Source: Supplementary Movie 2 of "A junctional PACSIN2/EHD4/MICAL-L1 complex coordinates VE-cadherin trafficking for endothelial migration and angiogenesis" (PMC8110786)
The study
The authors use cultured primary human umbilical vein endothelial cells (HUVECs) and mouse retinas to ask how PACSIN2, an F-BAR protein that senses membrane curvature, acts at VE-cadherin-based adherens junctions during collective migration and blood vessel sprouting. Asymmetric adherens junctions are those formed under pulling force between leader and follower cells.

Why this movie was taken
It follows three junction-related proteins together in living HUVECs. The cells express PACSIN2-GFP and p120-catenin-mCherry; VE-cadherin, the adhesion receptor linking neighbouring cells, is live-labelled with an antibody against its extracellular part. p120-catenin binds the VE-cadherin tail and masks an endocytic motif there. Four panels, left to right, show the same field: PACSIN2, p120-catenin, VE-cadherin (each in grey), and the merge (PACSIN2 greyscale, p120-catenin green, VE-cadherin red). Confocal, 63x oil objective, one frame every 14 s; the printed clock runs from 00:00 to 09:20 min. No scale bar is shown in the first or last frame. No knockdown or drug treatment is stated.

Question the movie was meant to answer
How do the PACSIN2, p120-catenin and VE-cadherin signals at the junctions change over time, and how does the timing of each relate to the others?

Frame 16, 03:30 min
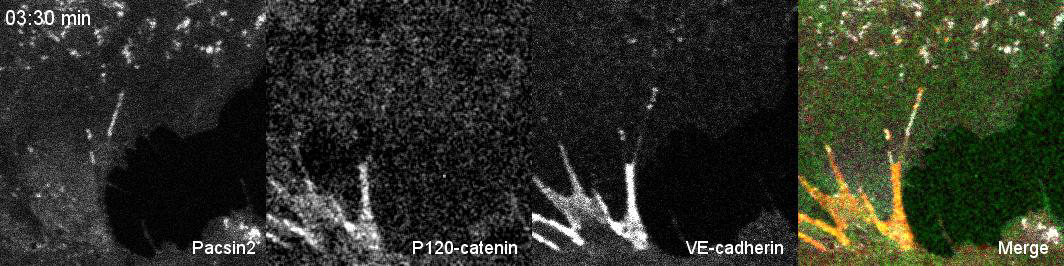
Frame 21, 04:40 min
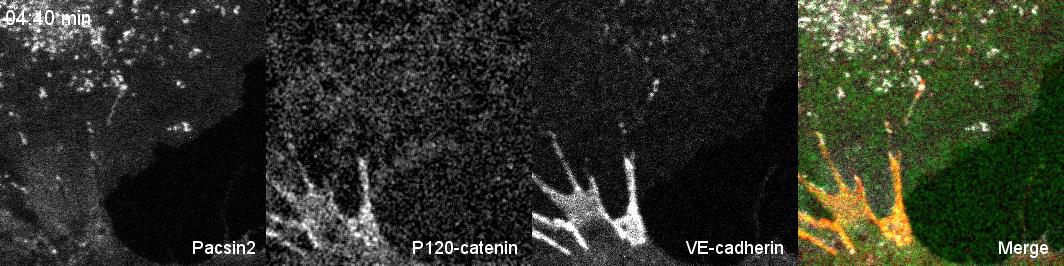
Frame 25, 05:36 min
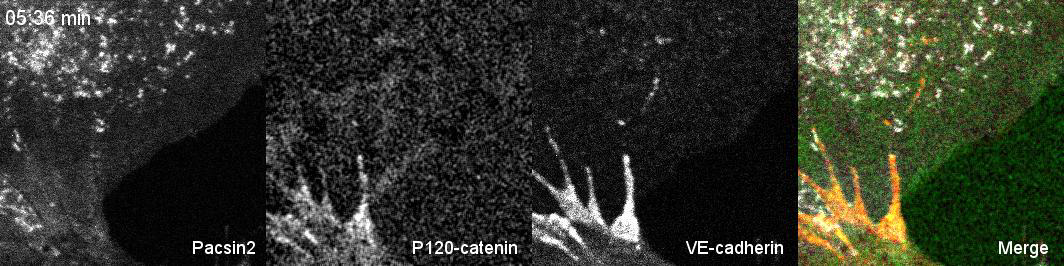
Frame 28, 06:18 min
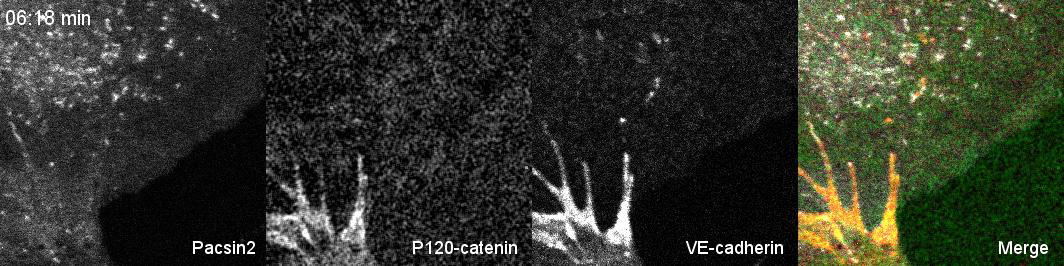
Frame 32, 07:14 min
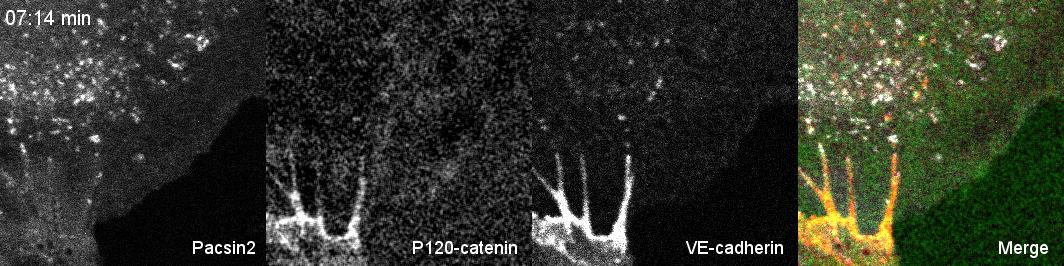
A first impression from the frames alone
P120-catenin bands appear at the spreading, VE-cadherin-free margin, while PACSIN2 marks the folding part of the margin. Seen: the p120 panel shows weak, repeated bands or patches away from any junction. One is a diagonal band running from the finger base along the advancing edge at 05:36-05:50; others lie near the margin at about 08:10, 08:24, 08:52 and 09:20. The merge is p120-dominant there, with no matching VE-cadherin or PACSIN2 line. The PACSIN2 arc at 07:42-08:10 sits on the inward-folding part of the same margin. Known: p120 not bound to cadherin can regulate Rho-family GTPases and protrusion. Inference: the cell may place p120 on protruding edge and PACSIN2 on retracting or folded edge, so p120 would have a second pool beyond junction protection. The notes did not describe this pool.

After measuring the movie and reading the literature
A junction protein also lines freshly advanced cell margins
In one movie of one spreading blood-vessel cell, p120-catenin, normally studied at cell-cell junctions, forms a faint rim at the free edge that is brighter where the edge has just moved forward; that the curvature-sensing protein PACSIN2 takes the remaining part of the edge is not shown.

What cannot be tested comes first. This is one margin of one cell, with no free-mCherry volume marker, no p120 that cannot bind cadherin, no GTPase biosensor, and no other movie carrying p120. Cause and mechanism stay open.

p120-catenin is usually watched at endothelial junctions, where it shields VE-cadherin from endocytosis. Here a faint second signal lies on the free margin of the PACSIN2-expressing cell, and it is real. The bands follow the margin outline. In frames 25-28 p120 climbs from about 31 grey levels outside the cell to 45 just inside the edge and falls back deeper in, while PACSIN2 and VE-cadherin show no peak. Rim exceeds interior in 153 of 213 segments.

Two recording effects matter. The p120 background rises about eight-fold, so growth with time must not be read biologically. And the VE-cadherin edge is displaced from the PACSIN2 edge by half of the next inter-frame movement, a lag near 7 s, which contaminates simple velocity correlations.

After realigning to the VE-cadherin edge, rim p120 was higher where the edge had just advanced than where it had just retracted in 29 of 32 frames, or 23 of 32 with interior subtracted. Within-frame correlation with the previous 14 s of movement was 0.43 (0.34 subtracted; p 0.002 each), and with the next 14 s -0.01. PACSIN2 and VE-cadherin rim ratios fell with advance, so thickness is an unlikely cause. Against this, the subtracted correlation is not significant in frames 34-40, frame means show no relation, the relation with next movement changes sign between epochs, and some velocity-binned contrasts are flat. The rim also occurs on just-retracted edge (54 of 88 segments): it is graded, not exclusive. Spill-over of lentiviral p120-mCherry is a fair alternative; endogenous p120 is very low where VE-cadherin cannot bind it (Fig. 3e).

The partition half of the claim is not supported. The PACSIN2 arc is one event, on a concave stretch that had just drawn in and then fills over, and p120 there (5.0) is no lower than elsewhere on the margin (3.8). PACSIN2 on an inward-curved fold fits its known curvature sensing.

The source paper does not report the rim; its text, Fig. 3, Supplementary Fig. 3a and peer review file treat p120 at junctions. Leading-edge p120 is established in epithelial cells with cortactin and VAV2 (PMC4007762). This is a live endothelial instance of a known localisation, with one modest addition: it tracks recent advance. The deciding experiment is free mCherry against wild-type and cadherin-uncoupled p120, with channels recorded simultaneously.

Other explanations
1. Rising display gain and noise (5%): background rises about 8-fold, but the rim is relative to the same frame's interior and present in 12/13 early frames. Explains visibility, not shape.
2. Sequential channel acquisition (10-15% as the whole movement effect): real and contaminates fixed-window correlations; VE-cadherin correlates too (r 0.28), and the fixed-window p120 test is not significant in frames 15-40 (p 0.07). It predicts correlation with next displacement; the re-aligned data follow previous displacement, though frames 2-14 also show next r 0.32. It cannot make a peak above the interior.
3. Thickness, ruffling or focus (10-15%): both proxies fall, not rise, in just-advanced rim. No free mCherry control.
4. Bleed-through (under 5%): no matching peaks.
5. Spill-over of lentiviral p120-mCherry beyond cadherin capacity (about 40%, compatible with the best explanation). In the paper's cells whose VE-cadherin cannot bind p120 (Fig. 3e, DEE and GGG) endogenous p120 staining is very low and no margin rim is evident, which weakly favours this rival; those crops were not chosen to show protruding free margin.
6. Partition, p120 on protruding and PACSIN2 on folding edge (10%): one arc event, and p120 at arc points (5.0, n 49) is not lower than at other margin points of the same frames (3.8).

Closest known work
Nearest: PMC4007762 (opened): p120 at the leading edge of lamellipodia in spreading HCT116 epithelial cells, enriched with VAV2 and cortactin after PTP-PEST knockdown, with raised Rac1 and motility; its introduction says p120 is at the leading edge of migrating epithelial cells and interacts with cortactin (Boguslavsky et al. 2007, not obtainable). Same: p120 at a protruding edge, outside junctions. Left as new: a live primary endothelial instance, with rim intensity related to edge advance in the preceding 14 s, in one cell.
PMC6119192 (opened by keyword): zebrafish junction-based lamellipodia with diffuse VE-cadherin; no p120, not free edge.
PMC5738342 (opened by keyword): endothelial JAIL; p120 returned only in a cited title (N-WASP-mediated p120/Arp2-actin interaction).
PMC7815704 (opened by keyword): JAIL review; p120 as VE-cadherin stabiliser.
PMC11532153 (opened by keyword): p120 review; no match for lamellipod, leading edge or protrusion.

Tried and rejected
- Fixed-window p120 vs edge velocity: VE-cadherin correlated more strongly, exposing the channel lag; replaced by VE-cadherin-aligned segments.
- Permuting segments freely within a frame ignores that neighbours are alike; repeated with a shift/flip null, result kept.
- Rim/interior p120 ratio: unusable as the interior reaches background; replaced with differences.
- Frame-mean p120 vs frame-mean edge movement: no relation.
- p120/PACSIN2 exclusion at the arc: no p120 deficit.
- First script failed on an import.
- Ten searches: no live endothelial free-edge p120 result found. Two guessed ids for the 2007 paper were not in the open collection.

